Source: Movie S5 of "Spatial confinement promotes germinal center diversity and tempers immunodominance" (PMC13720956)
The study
GCs are clusters of motile, proliferating B cells within lymphoid follicles. The authors alter the Gα13 signalling pathway, previously linked to GC B cell positioning, and examine cell movement and the B cell response.

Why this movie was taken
It is one of three movies of the Gα13-deleted condition (Gna13 fl/fl, S1pr2-CreERT2, Rosa26-Ai14/+), to be compared with Gna13 fl/+ controls. Mice were immunized with NP-KLH in alum, given tamoxifen on days 15 and 17 to delete Gna13 and switch on tdTomato in GC B cells, and the popliteal lymph node was explanted and imaged by two-photon microscopy on day 19. Orange: tdTomato (Ai14+) cells; tight orange clusters are GCs. Green: second harmonic signal. Gray spheres and trailing lines (past 350 s): cells tracked outside or near GC borders, with static or low-displacement cells filtered out. Yellow: tracks the authors put in a separate scoring category. Single panel, 65 µm stack, about 38 s apart, about 45 min; clock in min:sec. Scale bar 40 µm.

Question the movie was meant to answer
How do labelled cells outside or near the GC borders move, and where do they go relative to the GCs?

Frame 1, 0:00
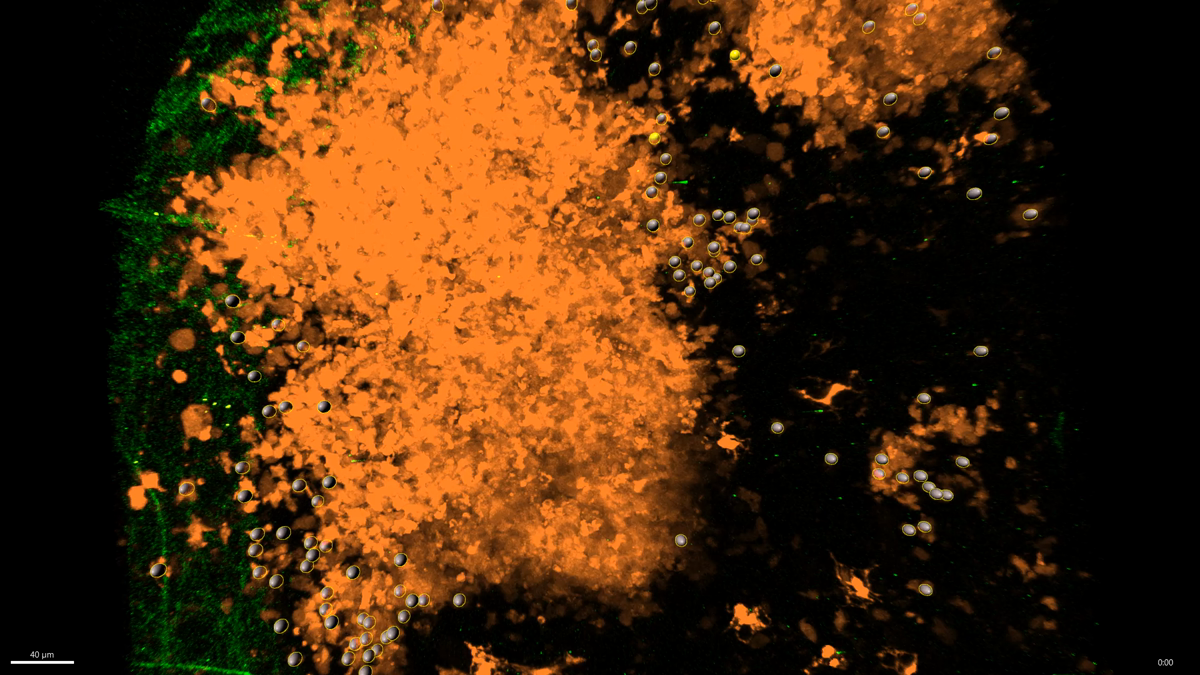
Germinal centers are crowded, open structures: their B cells crawl constantly, dividing and competing for antigen and T cell help, yet most stay within the cluster. In earlier work, part of this confinement came from S1PR2, which senses S1P, scarce in the GC core and more abundant outside. Its Gα13 signal activates Rho through ARHGEF1, restraining migration toward follicular chemoattractants as well as Akt signalling. Here Gna13 was deleted only after GCs had formed, so the movie probes whether established GCs still hold their cells, and whether cells outside travel away, wander or return.

At the start, the GCs are still recognizable. TdTomato cells pack a mass more than 200 µm across against the collagen-rich capsule, with a second dense GC nearby and a smaller, looser cluster deeper in the node. Their borders are ragged, and marked cells lie along the capsule-side edge, between the two large GCs and in small groups farther out. Deletion has therefore not dissolved the clusters by day 19, but one frame cannot show whether outlying cells are leaving or entering. The larger, branched tdTomato bodies are probably macrophages containing engulfed GC cells. S1pr2-CreERT2 can also label some follicular helper T cells, so not every labelled outlier need be a B cell.

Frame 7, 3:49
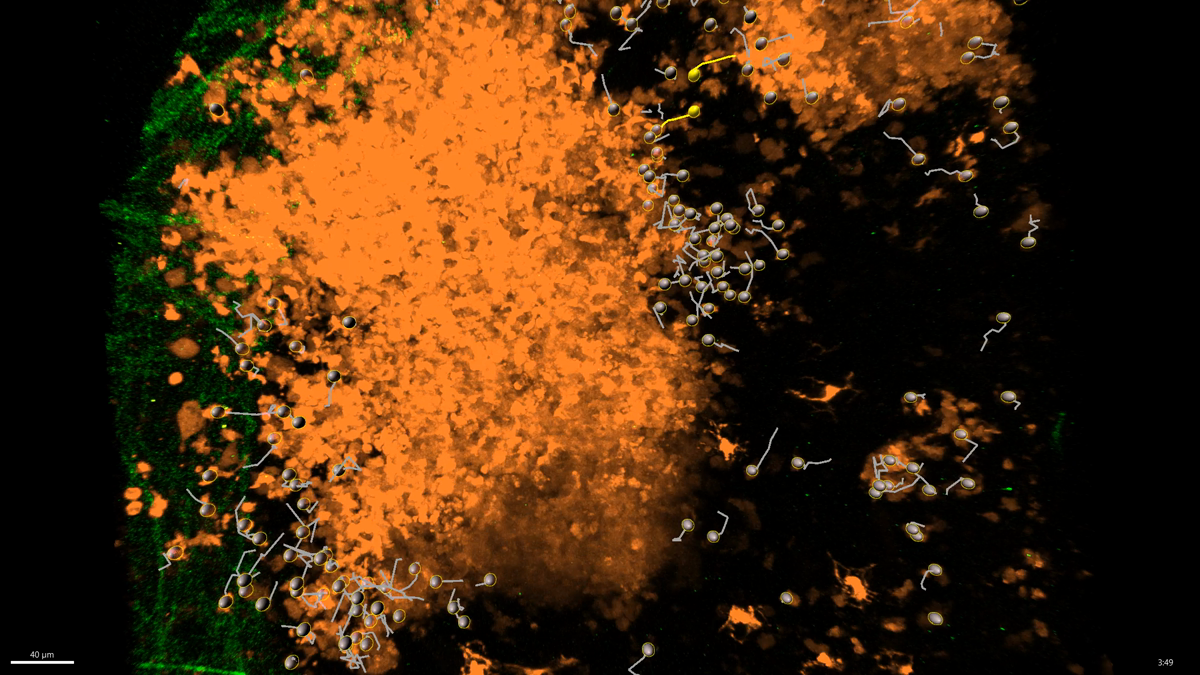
TdTomato cells outside the GCs are actively crawling, in several directions at once, so this is two-way traffic and not a mass exodus. The two cells the authors scored separately start at facing borders: one leaves the second GC, the other leaves the large GC, and both enter the gap between them. Each covers roughly 30 µm in under four minutes, about 7–8 µm/min, within the range known for motile lymphocytes. They may be crossing between GCs, but neither has arrived.

Below the gap, several isolated cells approach the large GC, while others move away from the second GC's lower edge. Cells bunched beside the large GC, and those at the small cluster, take short, turning paths, probably held by local cues or crowding. Without Gα13, exit is probably less restrained, yet inward movement suggests attraction persists; comparison with controls is needed.

The branched bodies stay put, supporting their identification as macrophages. The large GC's lower part dims in a single step while the rest of the GC and the macrophages keep their brightness, so this is probably an imaging change and not cells streaming out.

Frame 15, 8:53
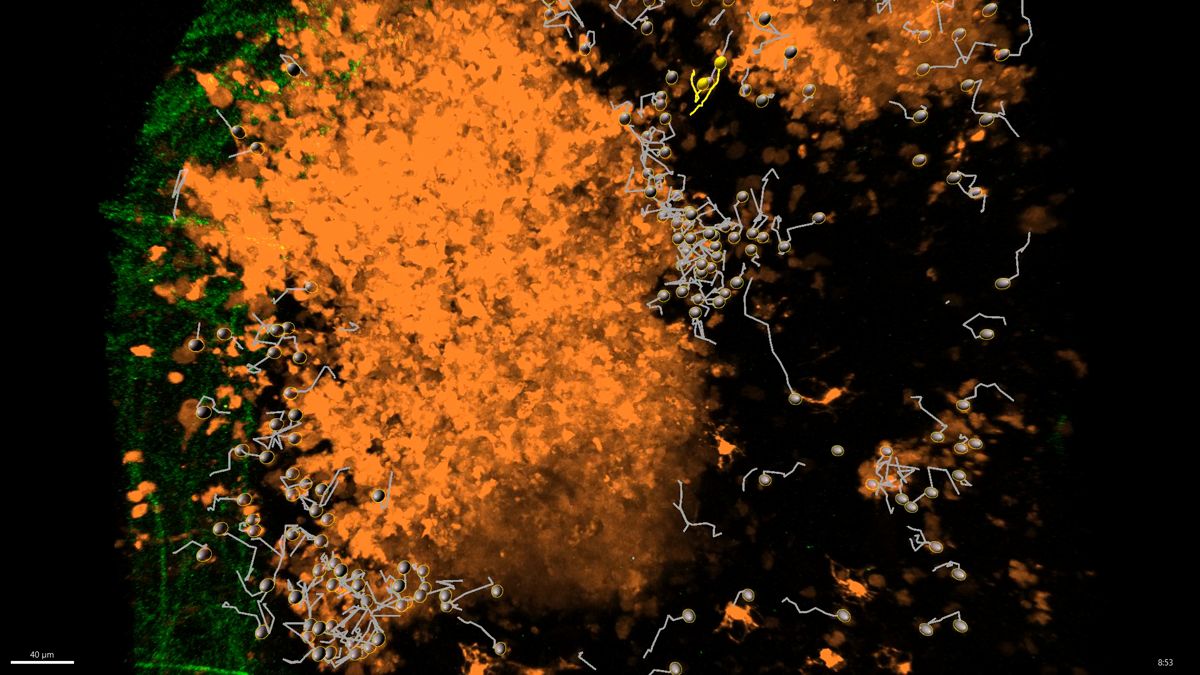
The gap between the GCs works as a passage in which motile tdTomato cells can cross, stall or turn. The separately scored cell that left the large GC meets its oppositely moving partner midway, then continues to within about 10 µm of the second GC's edge, some 35 µm further on. The partner turns and lingers in the gap, though their close pass makes identities slightly uncertain. Leaving one GC can therefore bring a cell close to the next one's border, but arrival is not yet shown.

Another cell breaks from the group beside the large GC and runs about 80 µm outward, at roughly 14 µm/min, ending near a branched, probable macrophage. Most of its neighbours keep turning locally, so crowding or local cues probably still hold them.

On the capsule side, one cell shuttles back and forth while a notch of open space along the ragged GC edge grows by about half. Local rearrangement could explain this, but so could slight tissue drift; the main clusters remain intact.

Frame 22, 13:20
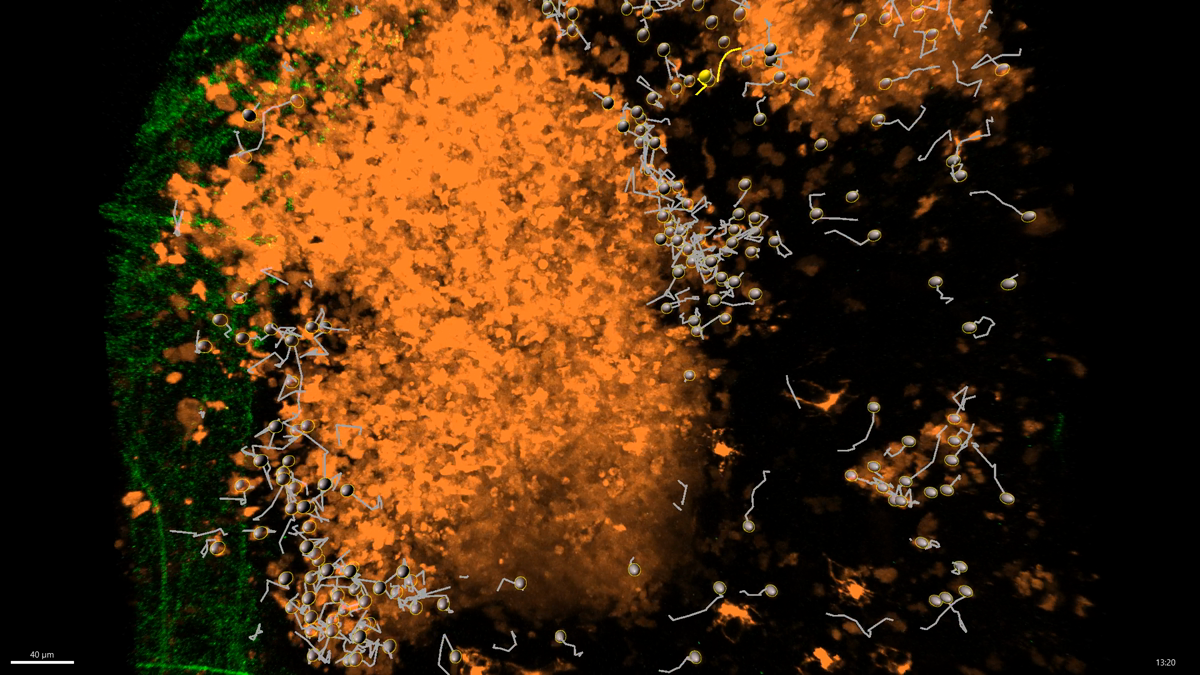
The gap between the GCs now works as a completed route for at least one cell. The separately scored cell that left the large GC presses on to the second GC's margin, where its track ends. It has arrived, but whether it entered or was lost among bright neighbours is unresolved. Its partner still lingers midway, while more tracked cells occupy the gap.

Elsewhere, outlying cells keep changing course. One that had been nearing the large GC turns and travels alongside it, while another leaves the small cluster, covering about 50 µm. The outward runner's track ends beside the probable macrophage, which does not establish contact or engulfment. Attraction to GCs is probably local and intermittent, not a steady pull.

On the capsule side, the notch opens further, gaining about a third in area and exposing dimmer cells, while the GC projection just above it holds its place. Because the collagen barely shifts, local rearrangement now looks likelier than drift, though depth change remains possible. Border cells crawl along this edge, and one emerges from it, without wholesale dispersal.

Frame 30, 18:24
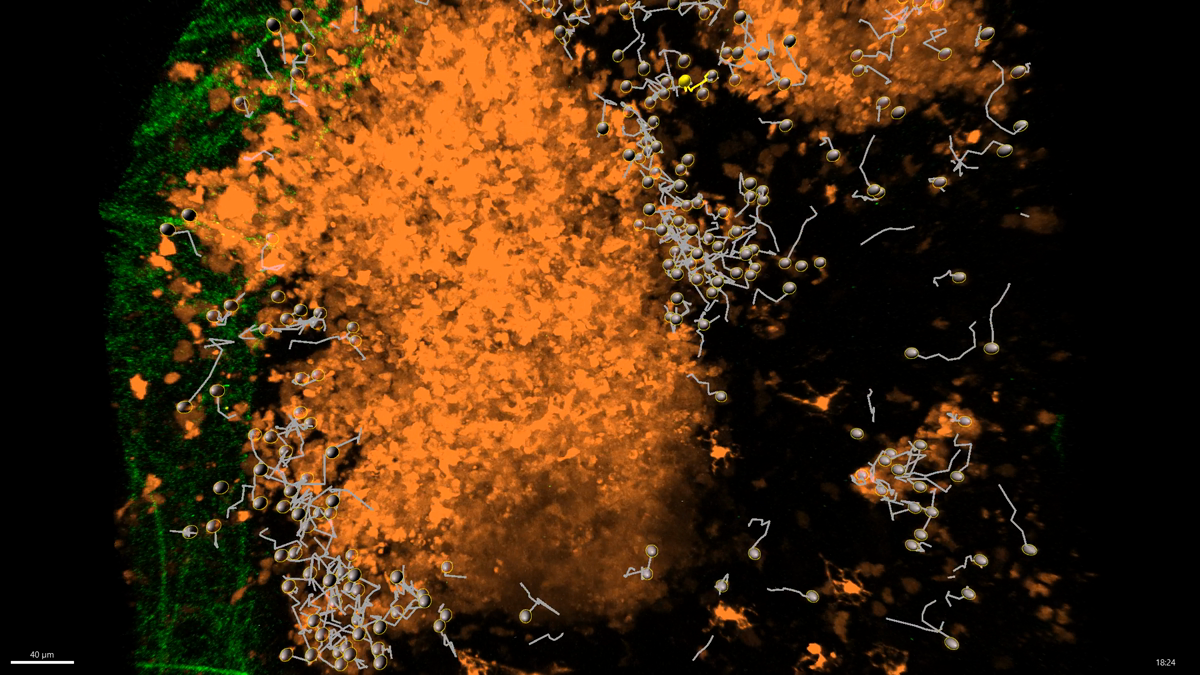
Traffic outside the GCs stays bidirectional, with cells joining and leaving the same borders. A cell that had been moving inward from below the second GC travels about 40 µm more, at roughly 8 µm/min, and reaches the group beside the large GC, while other tracked cells now fan out from that group. Farther down, a cell leaves the large GC's edge. The cell that left the small cluster keeps going, as another approaches that cluster from above. Without Gα13, cells probably still sense GC-associated cues, but local contacts and each cell's own persistence decide its path. In the gap, the remaining separately scored cell makes only about 12 µm net toward the large GC, so a crossing can stall for minutes.

On the capsule side, dimmer cells move within the notch, but it stays about as wide as before, so its opening has stopped without yet reversing. One cell nearby runs tens of micrometres along the capsule. The main GCs remain cohesive.

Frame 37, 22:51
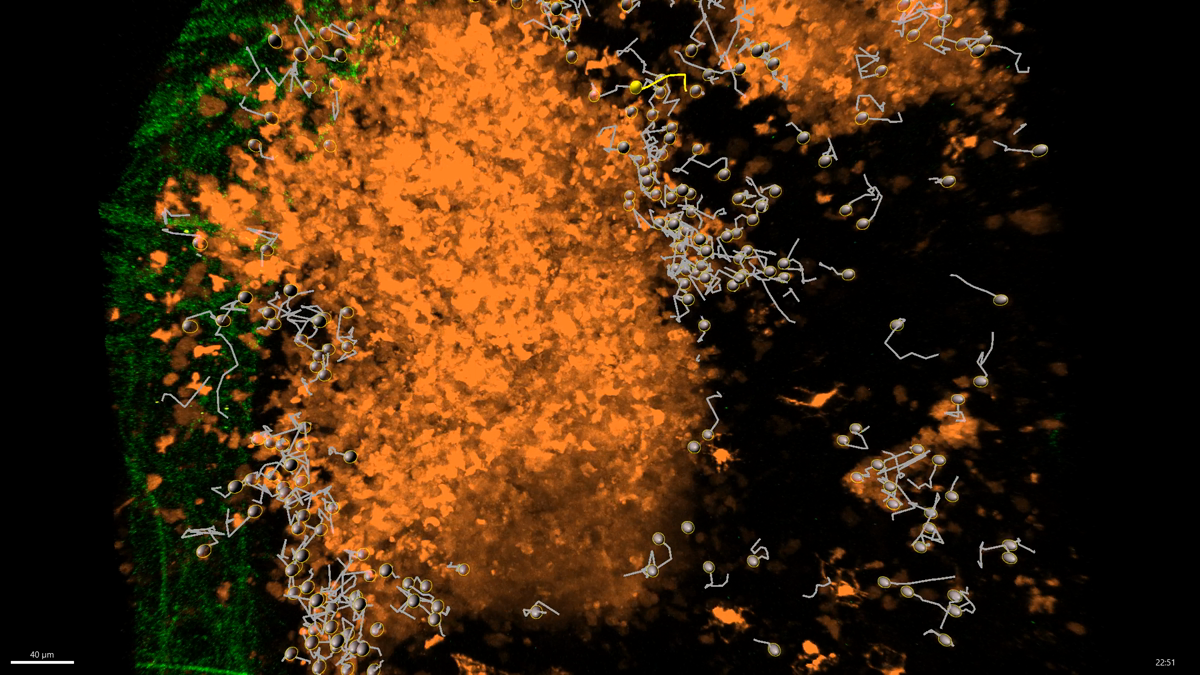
The separately scored cell that had stalled in the gap now commits to the large GC. After hesitating for about a minute, it runs nearly straight for roughly 30 µm, at nearly 10 µm/min, ending near the crowded border, though it has not visibly entered. An unscored neighbour has run ahead of it to that edge, while another unscored cell goes the opposite way, about 35 µm from mid-gap to the second GC's edge. Exchange therefore seems to run both ways at once. The pause, then the run, fits intermittent guidance or ordinary stop-and-go motility better than a steady pull.

Other cells diverge. The cell that left the small cluster stops, turns and lingers beside another, while a third nears that cluster from above. One cell moves about 25 µm outward from the region below the second GC, and another slides along the large GC's flank.

On the capsule side, one cell travels about 45 µm back toward the notch, where tracked cells turn along the rim. The dark space persists without clear enlargement, so without Gα13 this edge is still remodelling locally, not disintegrating.

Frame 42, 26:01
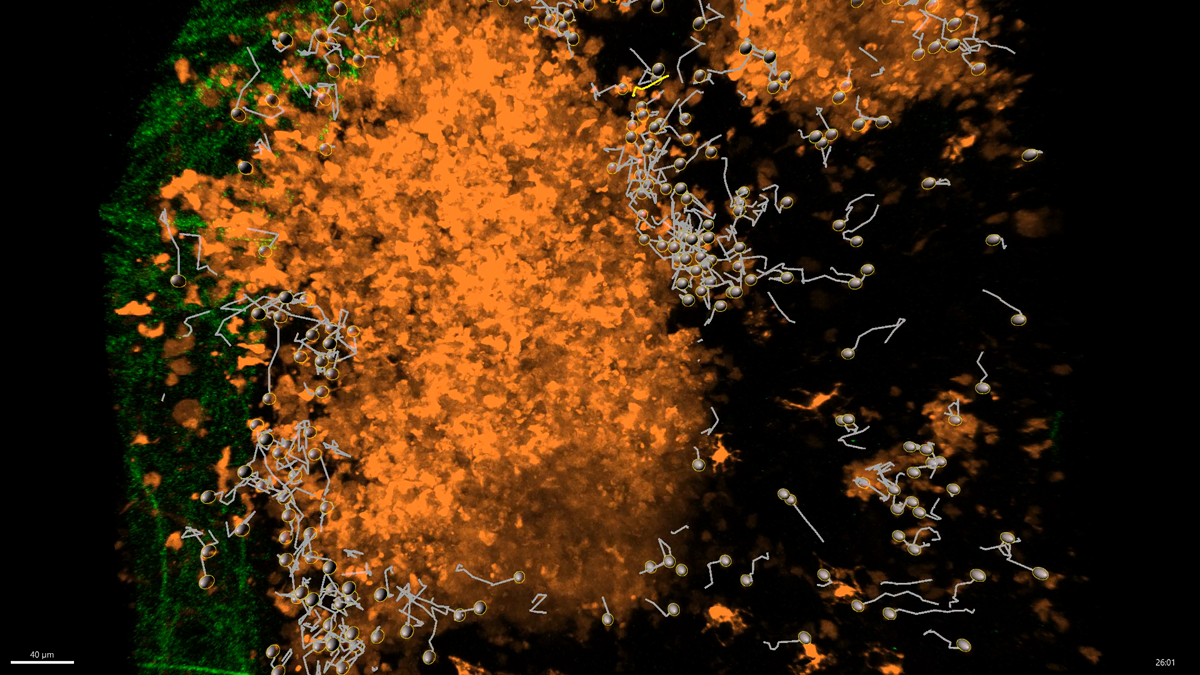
The second separately scored cell has reached the large GC: after its run it barely moves at the crowded border, then its track ends. As with its partner, this shows arrival, but not entry. The two have exchanged sides of the gap, so GC borders can both release and receive cells. Arrival need not last: the neighbour that ran ahead of it turns back nearly 20 µm into the gap. At the second GC, the unscored arrival moves about 10–15 µm over the bright rim, a candidate for entry, though it may lie above the GC.

Farther out, several cells now head toward the large GC. One that had lingered above the small cluster covers about 35 µm, another runs as far below it, and two neighbouring cells near the bottom go the same way. Their shared heading suggests a common cue or stromal path, probably still read without Gα13. It is not universal: one cell leaves the group beside the large GC, going about 45 µm outward, and one of the pair lingering beyond the small cluster moves farther away.

On the capsule side, a cell leaves the notch's upper rim and crosses about 45 µm of the dark space toward its lower edge at roughly 17 µm/min, so this space is passable to GC-derived cells. The large clusters stay cohesive.

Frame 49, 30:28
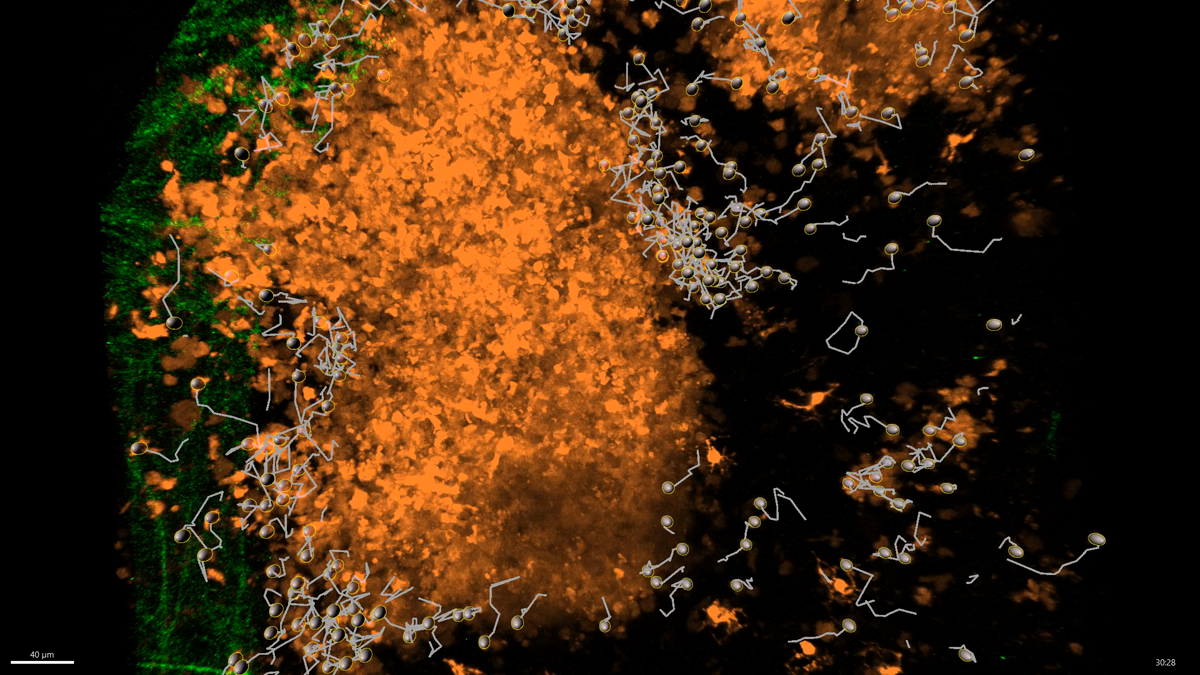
Cells outside the GCs do not sustain the shared heading of the last interval, which weakens the idea of one common cue. Two cells beyond the gap still travel toward the large GC, one covering about 40 µm at roughly 10 µm/min, but a third leaves the group beside the large GC and climbs about 30 µm toward the second GC. One inbound cell loops back above the small cluster, another slows and turns about 30 µm short of the large GC's lower flank, and a bottom runner turns up toward the small cluster. One cell travels about 40 µm farther away from all the GCs. Persistent walking with brief, local guidance probably explains this mixture better than steady attraction.

At the large GC's lower flank, one cell moves about 25 µm inward, apparently across the border. It is a candidate for entry, though it could lie above or below the GC within the stack.

On the capsule side, a cell leaves the notch's lower rim and crawls about 45 µm out over the collagen-rich zone, while tdTomato cells begin to refill the notch. This border therefore releases individual cells while still being rebuilt.

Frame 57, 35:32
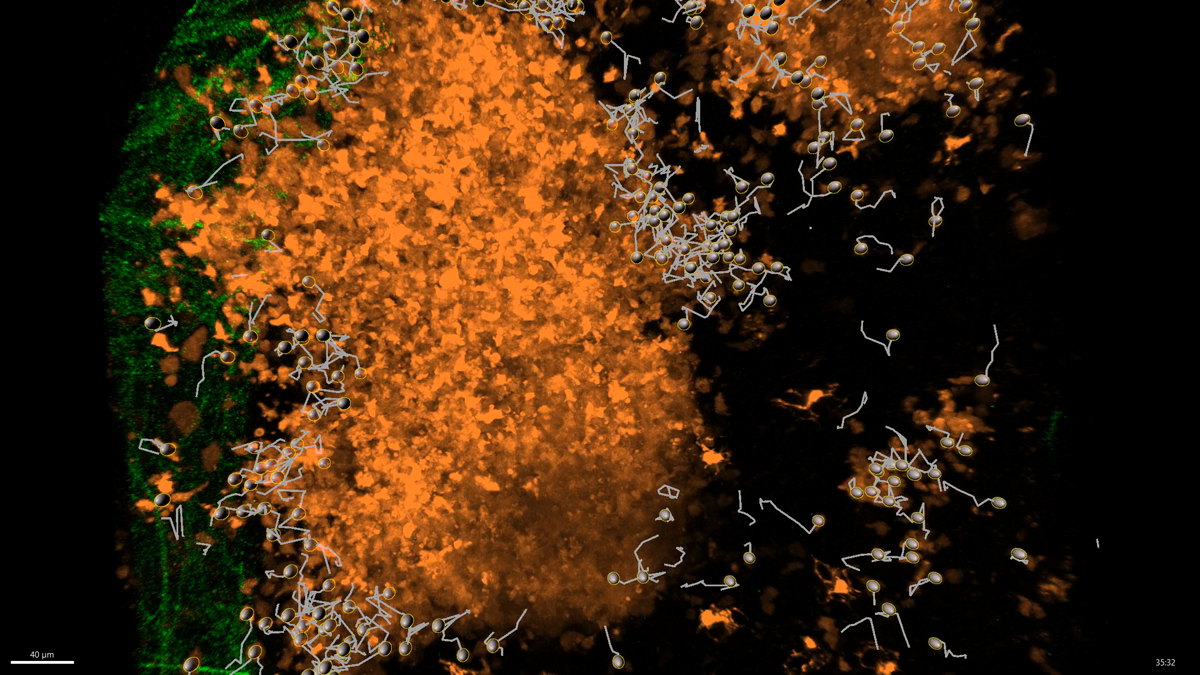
Cells outside the GCs are now reversing and changing borders, so leaving a border is a provisional step, not a lasting departure. The cell that left the notch's lower rim and crawled over the collagen-rich zone carries on along the capsule, then curves inward, covering about 25 µm net toward the notch's upper rim. Higher along the capsule, another cell travels about 40 µm and stops at the tip of the large GC's projection, apparently rejoining it.

On the follicle side, traffic also runs both ways. A distant cell covers roughly 35 µm and reaches the small cluster's upper edge, while another leaves that cluster over a similar distance. The inbound cell that had slowed short of the large GC's lower flank turns right round and travels 35–40 µm back out; the candidate for entry there loops locally, so entry remains unproven.

Without Gα13, local guidance probably still brings cells back, although random walking near a border would also produce returns. The notch persists, and the main GCs stay cohesive.

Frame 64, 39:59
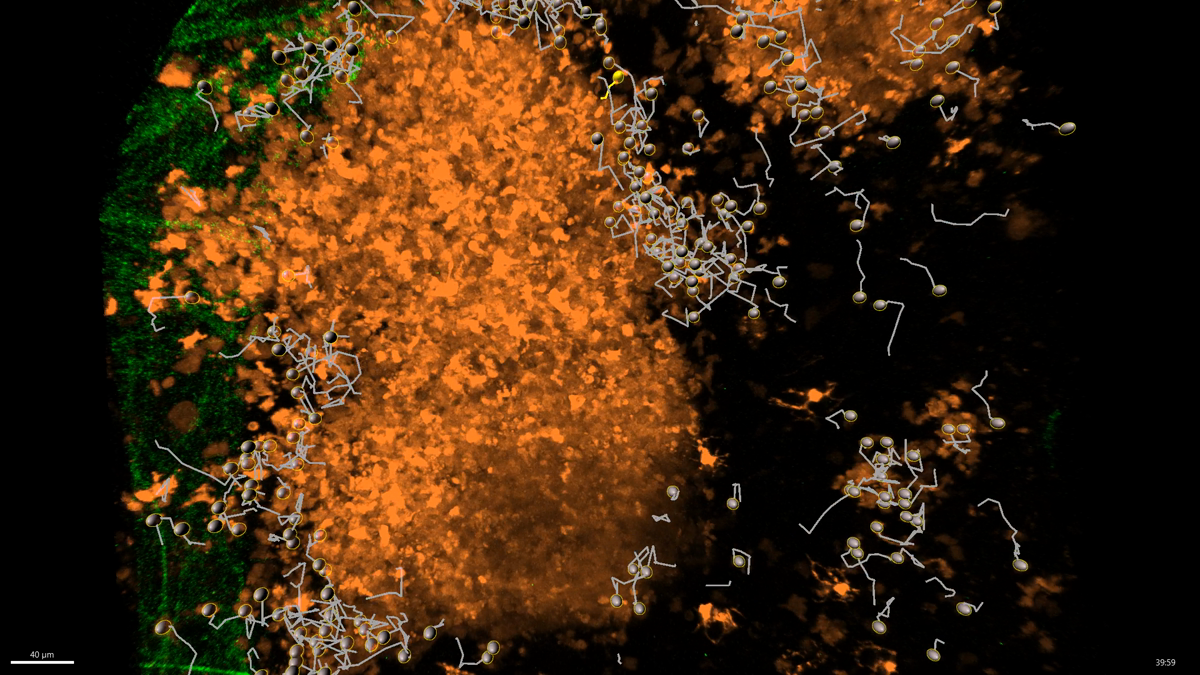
The capsule-side border of the large GC is now mainly regaining nearby cells, while on the follicle side several continue outward. The cell that had curved in from the collagen-rich zone completes its arc, covering another 25 µm or so to the notch's upper rim, on the opposite side from where it left. Lower down, a cell runs about 50 µm from the capsule to the GC border, and a third moves inward near the projection. Without Gα13, cells probably still respond to local cues there, although confinement by the capsule could also favour return.

Beyond the gap, one cell travels roughly 45 µm farther out, and the cell that left the small cluster adds about 40 µm. Yet another, the one that had turned back short of the large GC, reaches the small cluster, so movement away from one GC can lead to another cluster rather than permanent loss.

A newly scored cell at the large GC's gap-facing edge has moved only about 15 µm, too little to show crossing. The notch narrows but persists, without wider dispersal.

